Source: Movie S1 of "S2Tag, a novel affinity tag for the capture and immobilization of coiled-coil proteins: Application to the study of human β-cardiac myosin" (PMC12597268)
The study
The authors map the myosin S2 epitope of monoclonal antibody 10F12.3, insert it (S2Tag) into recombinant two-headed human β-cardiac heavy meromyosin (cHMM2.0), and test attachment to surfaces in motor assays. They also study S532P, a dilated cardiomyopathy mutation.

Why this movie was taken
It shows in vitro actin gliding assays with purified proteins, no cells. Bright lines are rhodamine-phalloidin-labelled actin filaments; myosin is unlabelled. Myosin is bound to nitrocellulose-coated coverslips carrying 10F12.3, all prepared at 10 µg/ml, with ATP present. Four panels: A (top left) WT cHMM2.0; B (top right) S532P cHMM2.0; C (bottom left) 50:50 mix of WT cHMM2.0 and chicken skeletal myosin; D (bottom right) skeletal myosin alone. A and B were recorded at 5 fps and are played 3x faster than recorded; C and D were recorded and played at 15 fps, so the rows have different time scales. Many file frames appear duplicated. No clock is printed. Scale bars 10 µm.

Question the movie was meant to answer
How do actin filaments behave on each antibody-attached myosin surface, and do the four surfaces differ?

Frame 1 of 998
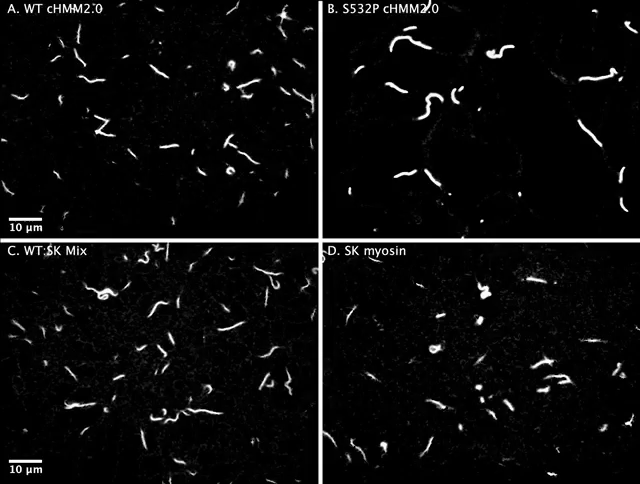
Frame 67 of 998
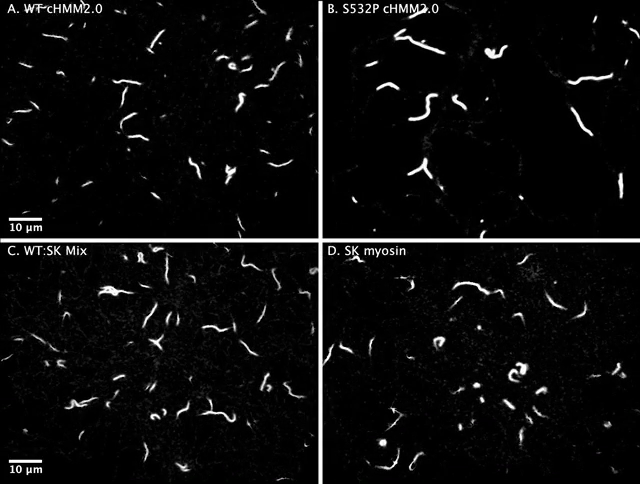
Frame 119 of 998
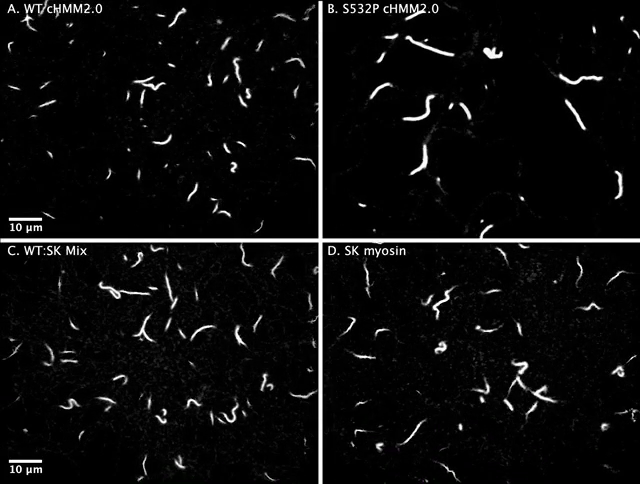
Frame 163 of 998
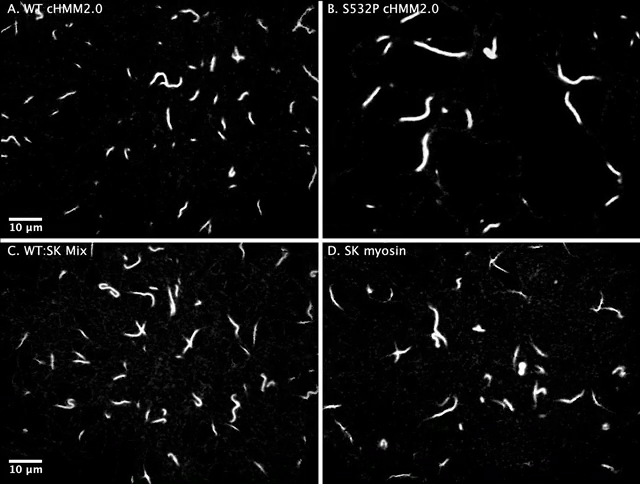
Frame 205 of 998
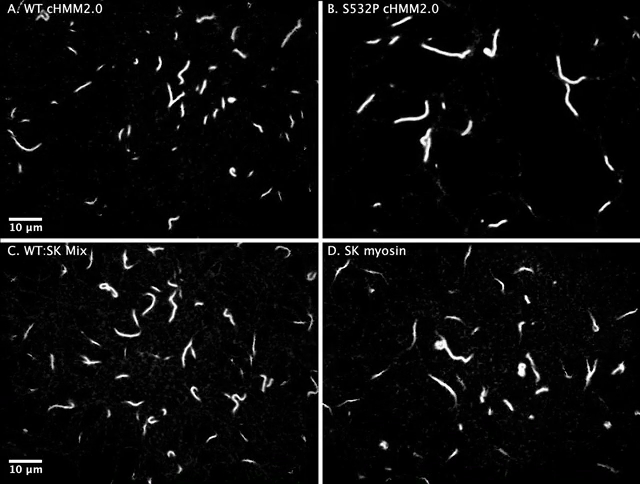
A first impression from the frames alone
S532P filaments travel along faint dotted tracks that are visible before they arrive. Frames show weak, punctate, curved lines that hold their place on the S532P lawn. At least three seem to predict later routes. A faint vertical line in the earliest frames matches where a filament lies at about 740-863, and a faint curve ahead of its tip at about 683-797 is the curve it turns onto by 863-940. The arc near the lower edge is visible at about 309-363, before another filament follows it at about 461-565. A short fragment descends the diagonal line at about 617-883, long after that line is visible. Lines also remain where filaments have passed. Inference: passing filaments may leave labelled residue, or strips of surface may be richer in active motors, so routes would be reused rather than chosen at random by the tip. This could also explain the 'fixed corners' in the notes. The main alternative is processing: temporal filtering or projection could print past and future paths into every frame.

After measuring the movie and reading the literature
Faint "tracks" are printed by movie processing
Faint lines do mark where actin filaments will later glide, but all four panels of this movie show them on both past and future paths, including with fast muscle myosin, so they most likely come from image processing that used the whole recording and not from tracks on the surface.

What could not be done comes first: the raw frames are not available, so the cause below is inferred from the published file, with one recording per surface.

The first reader saw something real. In the S532P panel, faint speckled lines hold their place from frame 1, and filaments later run along them. Pixels still waiting for their first filament average 2.27 grey levels; nearby ground that is never crossed averages 0.034. The opening 60 kept frames predict later paths with AUC 0.967, and the named loop, arc and diagonals all show it.

The biological reading does not follow, because the S532P surface is not special. Across the four panels, 50 of 50 testable path pieces first visited in the second half were already brighter than their surroundings at the start: 17 S532P, 7 WT, 15 mix, 11 skeletal. Past-only paths are marked just as well. In S532P, 3267 of 3473 late-path core pixels carry the line, against 468 of 28451 pixels well away from any path; 35 of 39 comparable off-path patches brighten when a filament is near, as halos or compression would. Three of 43 patches are strongly line-like, two of them at the border.

Residue left by filaments cannot explain marks made before arrival. In three panels the level is the same before and after passage. S532P shows a small rise, 2.01 to 2.88, which a little real residue might add to.

A direct test of route reuse is weaker than I first wrote. S532P filaments are borderline after 40 frames (p 0.055) and at chance after 150 (p 0.44), but with only 17 path pieces. WT, mix and skeletal paths overlap earlier ones more than shifted copies do, for a reason I did not test. Guided routes are therefore not disproved; these lines simply do not support them.

What fits is processing that used the whole stack. In simulation, weighting frames by a maximum or mean projection leaves noise on all past and future paths and little elsewhere; past-only filtering and subtraction do not. Which operation was used is unknown. Core line level and filament brightness suggest a flat mask, while the on-path correlation favours the mean in three panels. The Methods, figures and supplement text mention no such step and no tracks; the Fig. S4 image could not be opened. The nearest paper opened, PMC7895523, shows maximum projections of gliding stacks openly to display tracks.

I judge the finding an artefact, about 93%. Checking the raw stack, which the authors offer on request, would settle it.

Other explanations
1. Motor-rich strips guide filaments (about 2%). For: lines precede arrival; S532P reuse at 40 frames is borderline (0.188 vs 0.143, p = 0.055); WT, mix and skeletal reuse exceeds shifted paths at both gaps (for example WT 0.546 vs about 0.46). Against: the same near one-to-one map on all four surfaces and few unvisited lines; S532P reuse after 150 frames is not above chance (0.148 vs 0.143, p = 0.44), though with only 17 pieces and able to detect only about 6 points of extra reuse.
2. Labelled residue left by filaments (about 2%). For: S532P paired pixels 2.01 before, 2.88 after (medians 1.30, 1.49). Against: 50 of 50 late pieces are marked before arrival; no step in three panels; S532P strips visited only early stay flat at 1.7-2.1. A small residue on top of the artefact in S532P is not excluded.
3. Compression or camera lag alone (about 2%). Compression-like halos are present. Past-only filtering does not print future paths; that compression could not do so hundreds of frames ahead is inference.
4. Traffic before recording marked the same lines (about 1%). It should leave many marked lines unused in the movie; few candidates, mainly at the border.
(Absolute difference from the mean is a variant of the processing explanation; simulated ratio 3.3 makes it a poor fit, a check.)

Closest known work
Nearest: PMC7895523 (opened at keyword passages). Same kind of cardiac myosin gliding assay, camera and tracking. Its movie legend says the last image of each panel is a maximum projection of the stack "revealing the tracks followed by the individual filaments". Same: a whole-stack path map. Differs: shown openly as a final image. It does not show that the present movie was processed this way. What is left as new: only a caution about this file.
Also opened at passages: PMC6445948, gliding paths described as randomly distributed; PMC8866476, microtubule trajectories set by tip fluctuation; PMC5524339, pauses with mutant myosin; PMC6155018, nothing on tracks. PMC12597268 is the source.

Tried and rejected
- Residue by before/after level: no step in three panels; S532P difference present but small, and flat in time courses of strips visited only early.
- Pre-arrival level vs future dwell: rho 0.16 over the mask (1.1 to 3.4 across dwell bins), nearly flat in cores.
- Identifying the operator: not achieved; mean, SD and maximum projections all correlate.
- Simulation of 12 operations besides raw: only maximum and mean weighting gave high selectivity.
- Route reuse: S532P borderline at 40 frames, null at 150, low power. WT, mix and skeletal exceed shifts; uneven illumination or the mask could cause this, not tested.
- My earlier statement that off-path residue was only blocks and halos was by eye. Measured, it holds for 35 of 39 comparable patches, with a few border exceptions.

